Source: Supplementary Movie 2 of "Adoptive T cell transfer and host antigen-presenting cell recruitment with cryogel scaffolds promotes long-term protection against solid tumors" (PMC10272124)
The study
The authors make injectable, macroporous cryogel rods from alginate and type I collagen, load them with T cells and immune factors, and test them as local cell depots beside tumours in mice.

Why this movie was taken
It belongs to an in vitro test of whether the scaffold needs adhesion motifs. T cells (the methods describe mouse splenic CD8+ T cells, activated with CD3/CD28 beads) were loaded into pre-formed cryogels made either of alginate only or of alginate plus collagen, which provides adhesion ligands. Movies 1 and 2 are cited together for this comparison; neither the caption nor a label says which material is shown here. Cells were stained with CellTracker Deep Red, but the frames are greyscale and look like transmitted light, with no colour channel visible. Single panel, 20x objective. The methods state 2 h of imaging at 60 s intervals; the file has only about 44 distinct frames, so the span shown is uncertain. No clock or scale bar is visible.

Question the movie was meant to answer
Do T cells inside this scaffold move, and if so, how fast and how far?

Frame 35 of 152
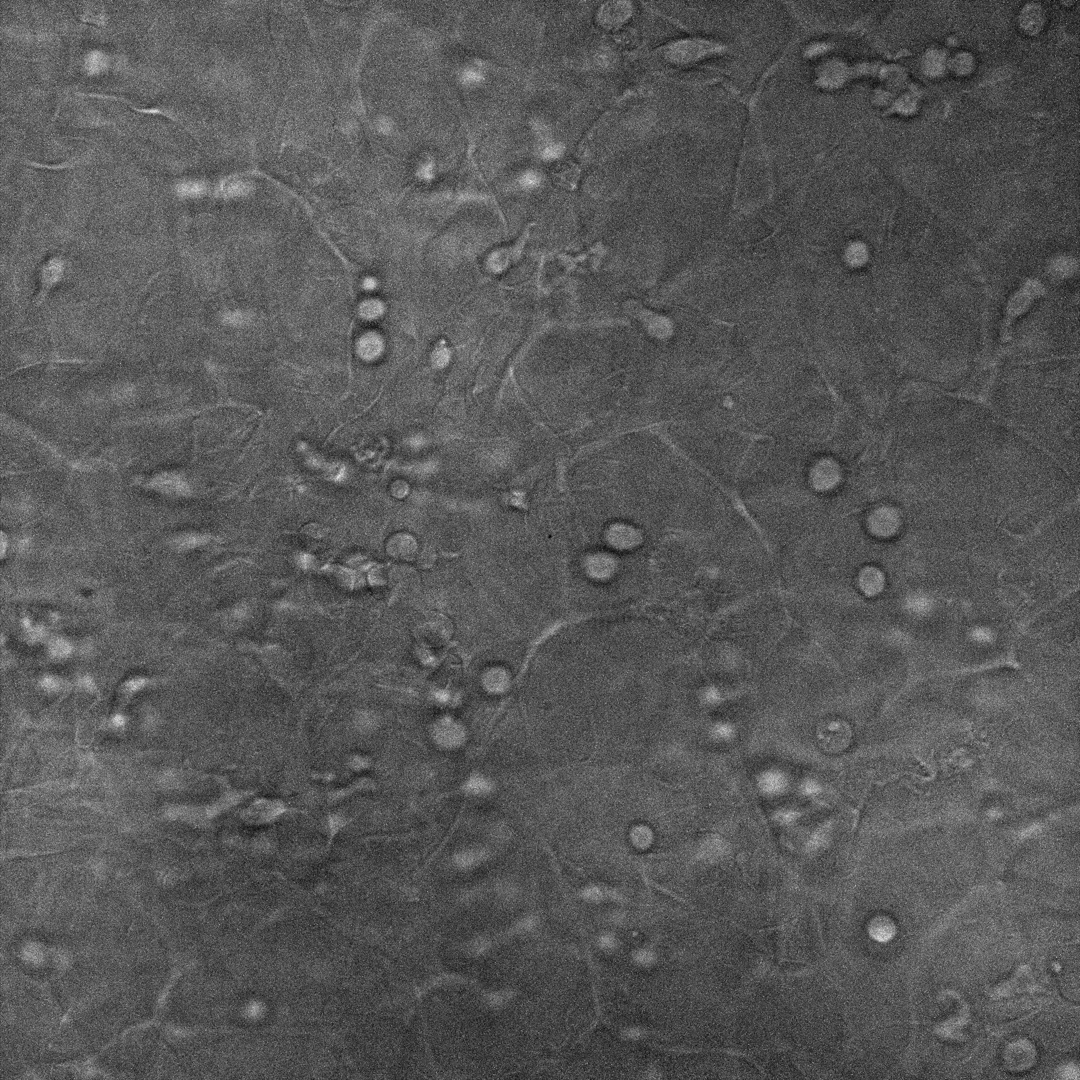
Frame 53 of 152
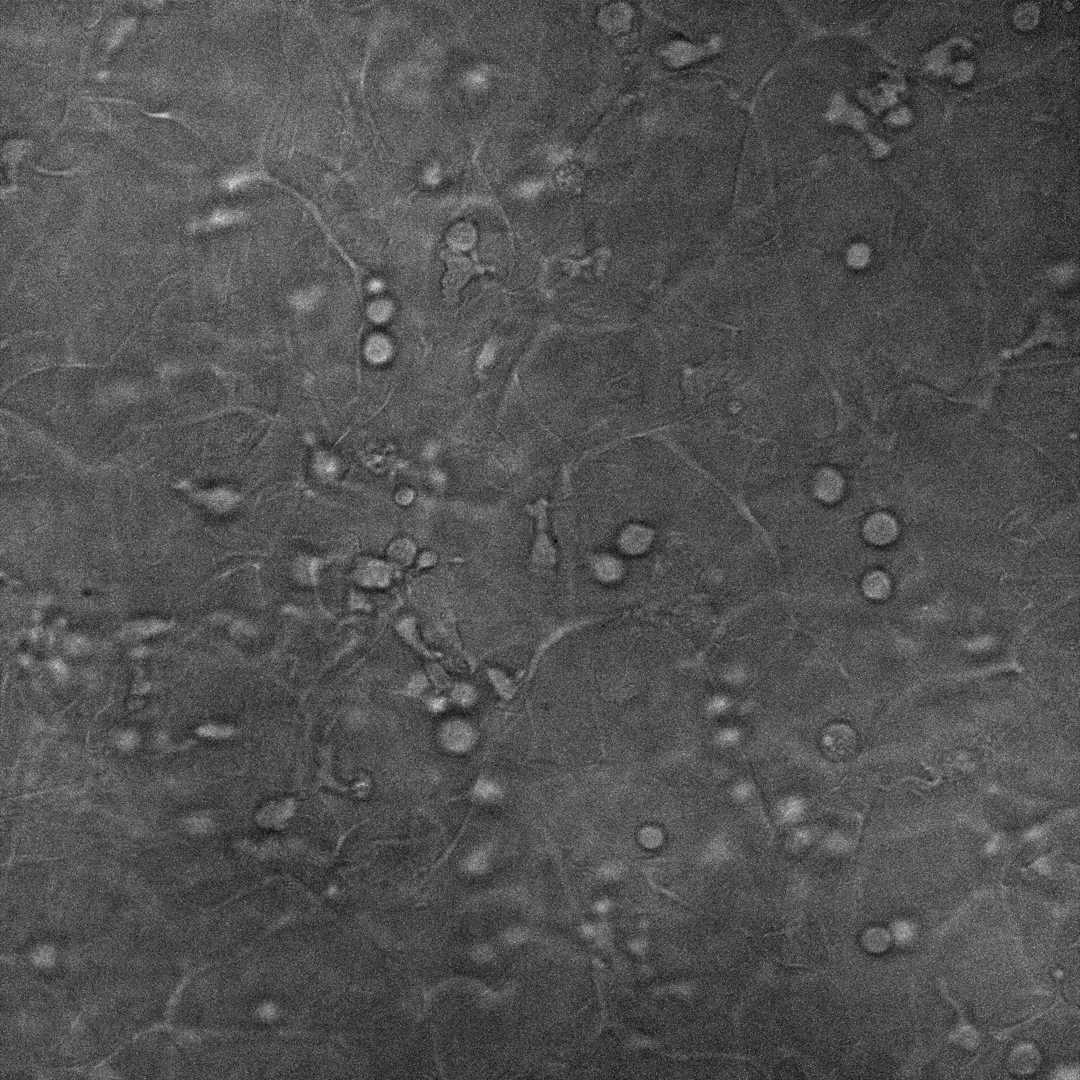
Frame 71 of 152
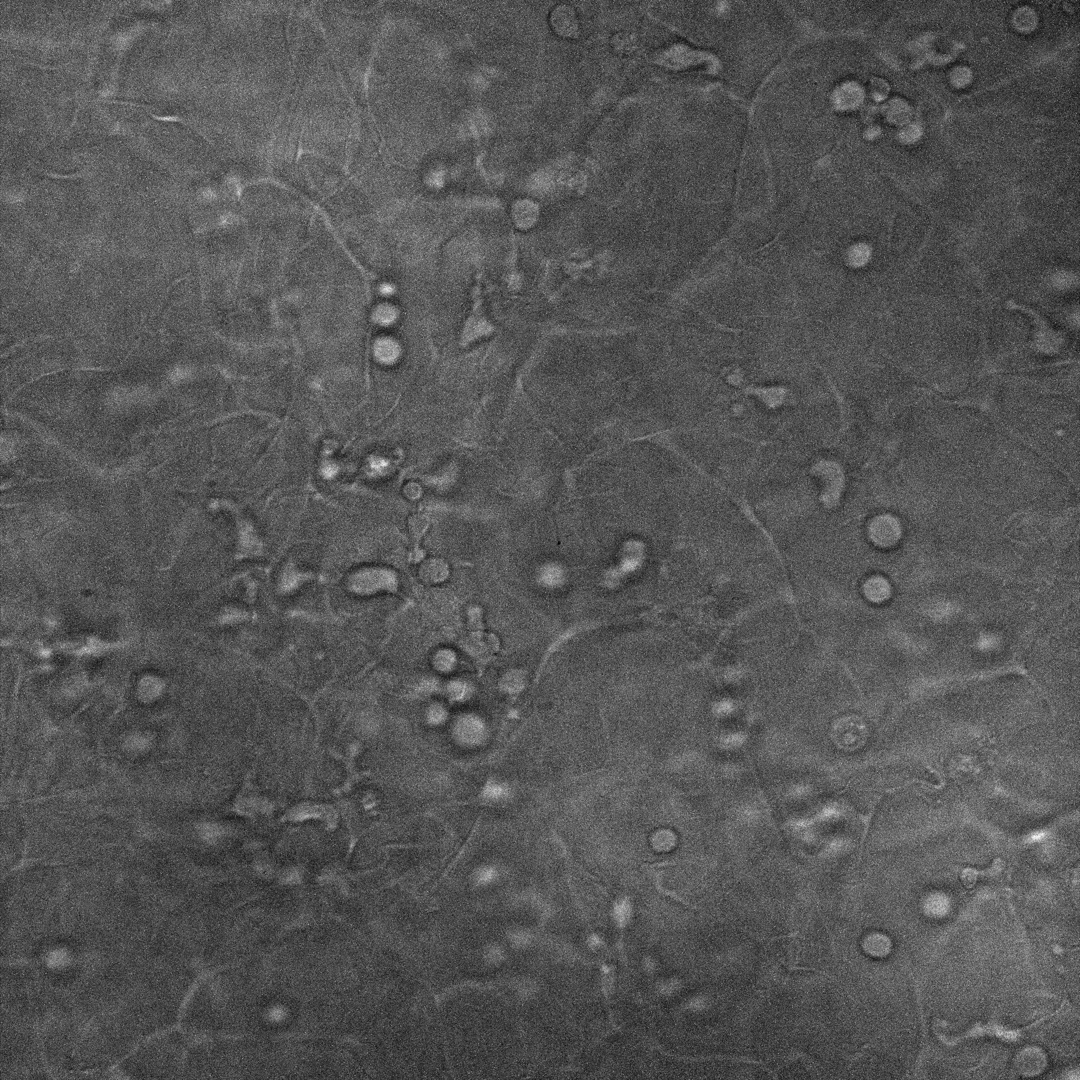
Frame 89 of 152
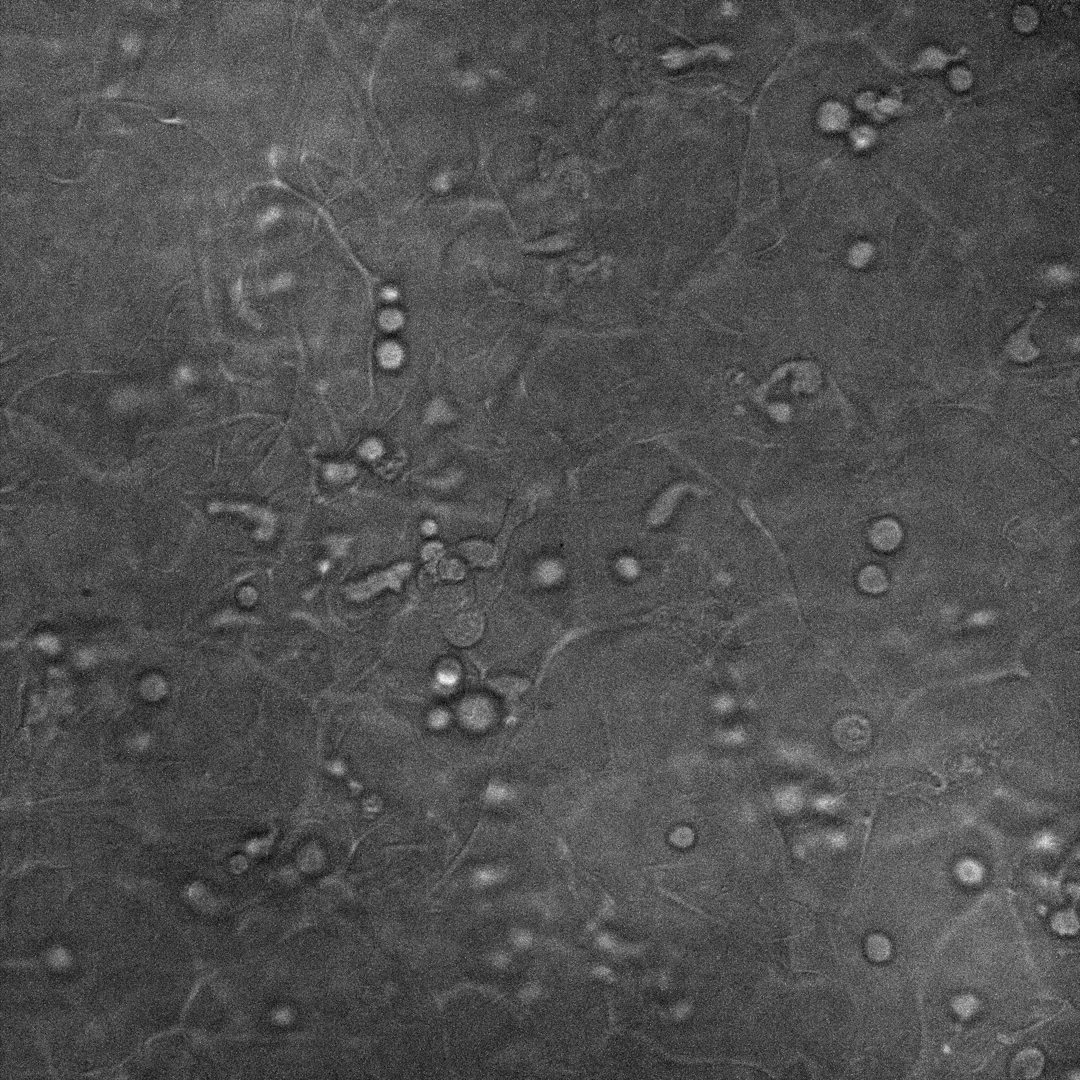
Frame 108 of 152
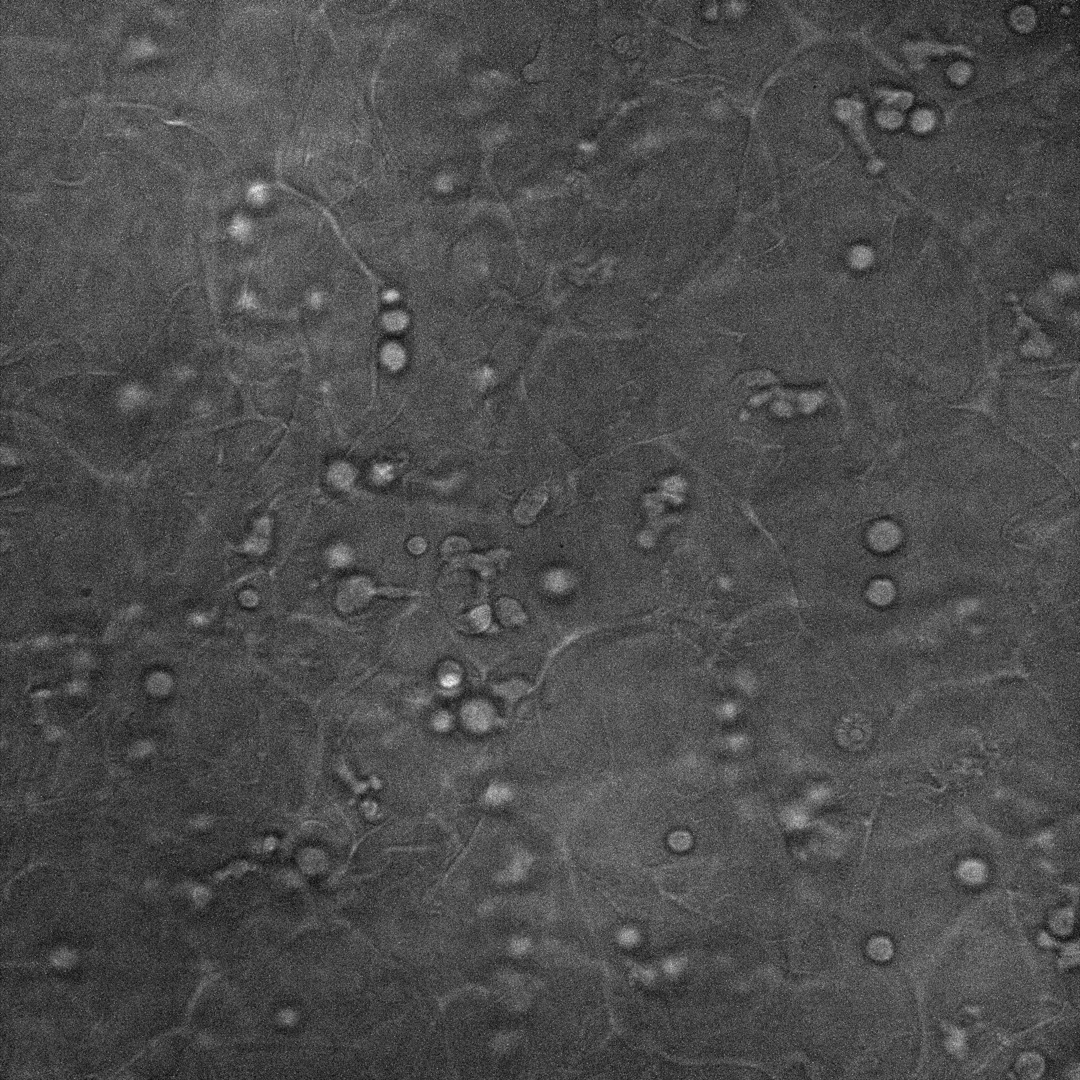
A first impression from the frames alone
A long-quiet round T cell abruptly polarises, leaves its neighbours and goes straight to another crawler. Seen: the cell is a smooth sphere moving only with the gel from frame 1 to 68, is bean-shaped at 71, has left with a tail at 75, and touches the wedge-shaped crawler at 79. Its two partners stay round to the end. Established: T cells can switch between arrested and motile states. Inference: the switch is sudden and cell-autonomous or locally triggered, because adjacent cells in nearly the same place did not switch. The nearby crawler came into focus shortly before, so a short-range cue is possible but rests on one event.

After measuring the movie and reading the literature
A resting T cell suddenly starts to crawl
One of three round, still T cells in a gel pore changed shape and crawled off between two successive images while its two neighbours stayed round, but whether a nearby crawling cell set it off is untested, and seven other round cells with crawlers just as close did not switch.

First the limits. The cause of the switch cannot be tested in this film: no signal was imaged, scale and interval are uncertain, and only two clear departures from the round state were found. What follows about cause is inference.

What is seen is sound. One of three round cells rests for 23 distinct images, becomes bean-shaped, grows a tail and leaves; two of three stay round. The film has 43 distinct images and then loops, so this is one event seen once. The aspect ratio goes from 1.12±0.06 to 1.87 at frame 71 and 2.43 at 74, while the partners stay at or below 1.22. The cell is followed at every image and its site is then empty, with negligible drift, so a swap through focus is very unlikely.

"Straight to another crawler" is too strong. The path is straight, but 21-31 degrees off the crawler; that is roughly toward it, and chance gives as good a heading about 14% of the time. Contact is at frame 77, in a small shared pore, and the crawler had been there for about ten distinct images.

Did the crawler trigger it? Seven other long-followed round cells had a deformable cell at least as near, one of them in nearly all of 34 images, and none of the seven switched. That sample is biased, because cells that stay round are the ones tracked for long. Evidence on the other side: the second clear departure, a pair at 56-62, also occurred as other deformable cells arrived; activity within 60 px of the cell was higher before the switch than in all 21 of its earlier samples, and within 120 px higher than in 20 of 21. Brightness also rose at the very image of the switch, although it did so at 41 and 111 as well. A possible extra departure in the first draft was withdrawn, since overlap of two spheres explains it better.

The best reading is ordinary asynchronous onset of crawling, about 75%; a local cue is at about 13%.

The source experiment appears in Supplementary Fig. 3, which plots tracks, speed and track length for 40 cells per material but no resting states or neighbour effects; the text does not mention them. The nearest paper opened describes spontaneous change from sessile, round T cells to crawling ones in 3D collagen, with many remaining spherical. Attraction between cytotoxic T cells is known upon target engagement, which is not shown here. Only one cell leaving a group of three is left as new, and it is a single example of known behaviour.

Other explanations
1. Short-range cue from the crawler (soluble or a thin contact out of plane): about 13%. For: it came to about 105 px at frame 65, two images before; nearby activity highest for this cell in 60 px annulus (above 21 of 21 earlier samples); both clear departures had a crawler near; the pair then shares the pore to the end. Against: ten images of earlier co-residence; 0 of 7 other exposed round cells switched (biased sample); across nine round cells equal or greater activity in 192 of 336 (60 px), 219 of 336 (85 px) and 229 of 336 (120 px) samples, a crude measure that also counts neighbouring round and out-of-focus cells. One isolated cell had 0 of 35 such samples at 60 px and also stayed round, so it does not separate the readings.
2. Disturbance or light change: about 5%. For: mean brightness rises 80.3 to 85.8 at frame 71, the image of the switch; Movie 1 has a stage jump of about 5 px at frame 74; whether both fields were imaged together is unknown. Against: similar rises at 41 and 111; field-wide activity at 71 is 8.58% against 7.91% at 68 and 8.31% at 74, slightly up but below many earlier images; 2 of 2 partners did not react.
3. Release from trapping or weak adhesion: about 5%. For: the lower sphere shifts about 6 px at 74 and 12 px at 105. Against: the top cell changes shape before it moves.
4. Focus swap, repeated frame or drift: under 2%.

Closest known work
Nearest opened: PMC2276041 (Friedl and Brocker 2000, passages): T cells in 3D collagen start migrating spontaneously; 20-50% migrate, the rest show temporary activity or a spherical non-migratory state; transition from sessile and round to polarised is described as a default programme. Same: round-to-polarised onset in a mixed population. Differs: human CD4 cells in fibrillar collagen. What is left as new: only that one cell of a touching-distance group of three left alone, in a cryogel pore, one example.
PMC7669268 (CTL swarming, passages opened): mouse cytotoxic T cells attract distant T cells by CCL3/CCL4 when engaging cognate targets; no chemotaxis near control tumouroids, some chemokinesis. Differs: antigen engagement, not shown here.
PMC4328143 (not opened, abstract only): stochastic switch to amoeboid motility in zebrafish progenitors.
PMC6143661 (not opened, abstract only): T cells aggregate via LFA-1/ICAM-1; relevant only to the later pairing.

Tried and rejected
Withdrawn from the first draft: a second departure near (960,904) at 23-26. The longer sequence shows that sphere sliding onto its bright neighbour at 23 and two round cells again from 44-47, so it was probably hidden by overlap, and the crawler is a separate cell. Also withdrawn: the heading as evidence against attraction; 25 degrees is within what chance gives 14% of the time and is toward the crawler.
First tracking run used wrong starting positions, so its labels top and mid were the middle and lower cells; repeated in a check. Median-background outlines were unusable; replaced by a local threshold. Automatic round-cell links gave many loose tracks; only high-match tracks were examined by eye. Movie 1 detections ended mostly through linking breaks. Registration across the loop fails; those images were not used.
No significance for neighbour distance is claimed.

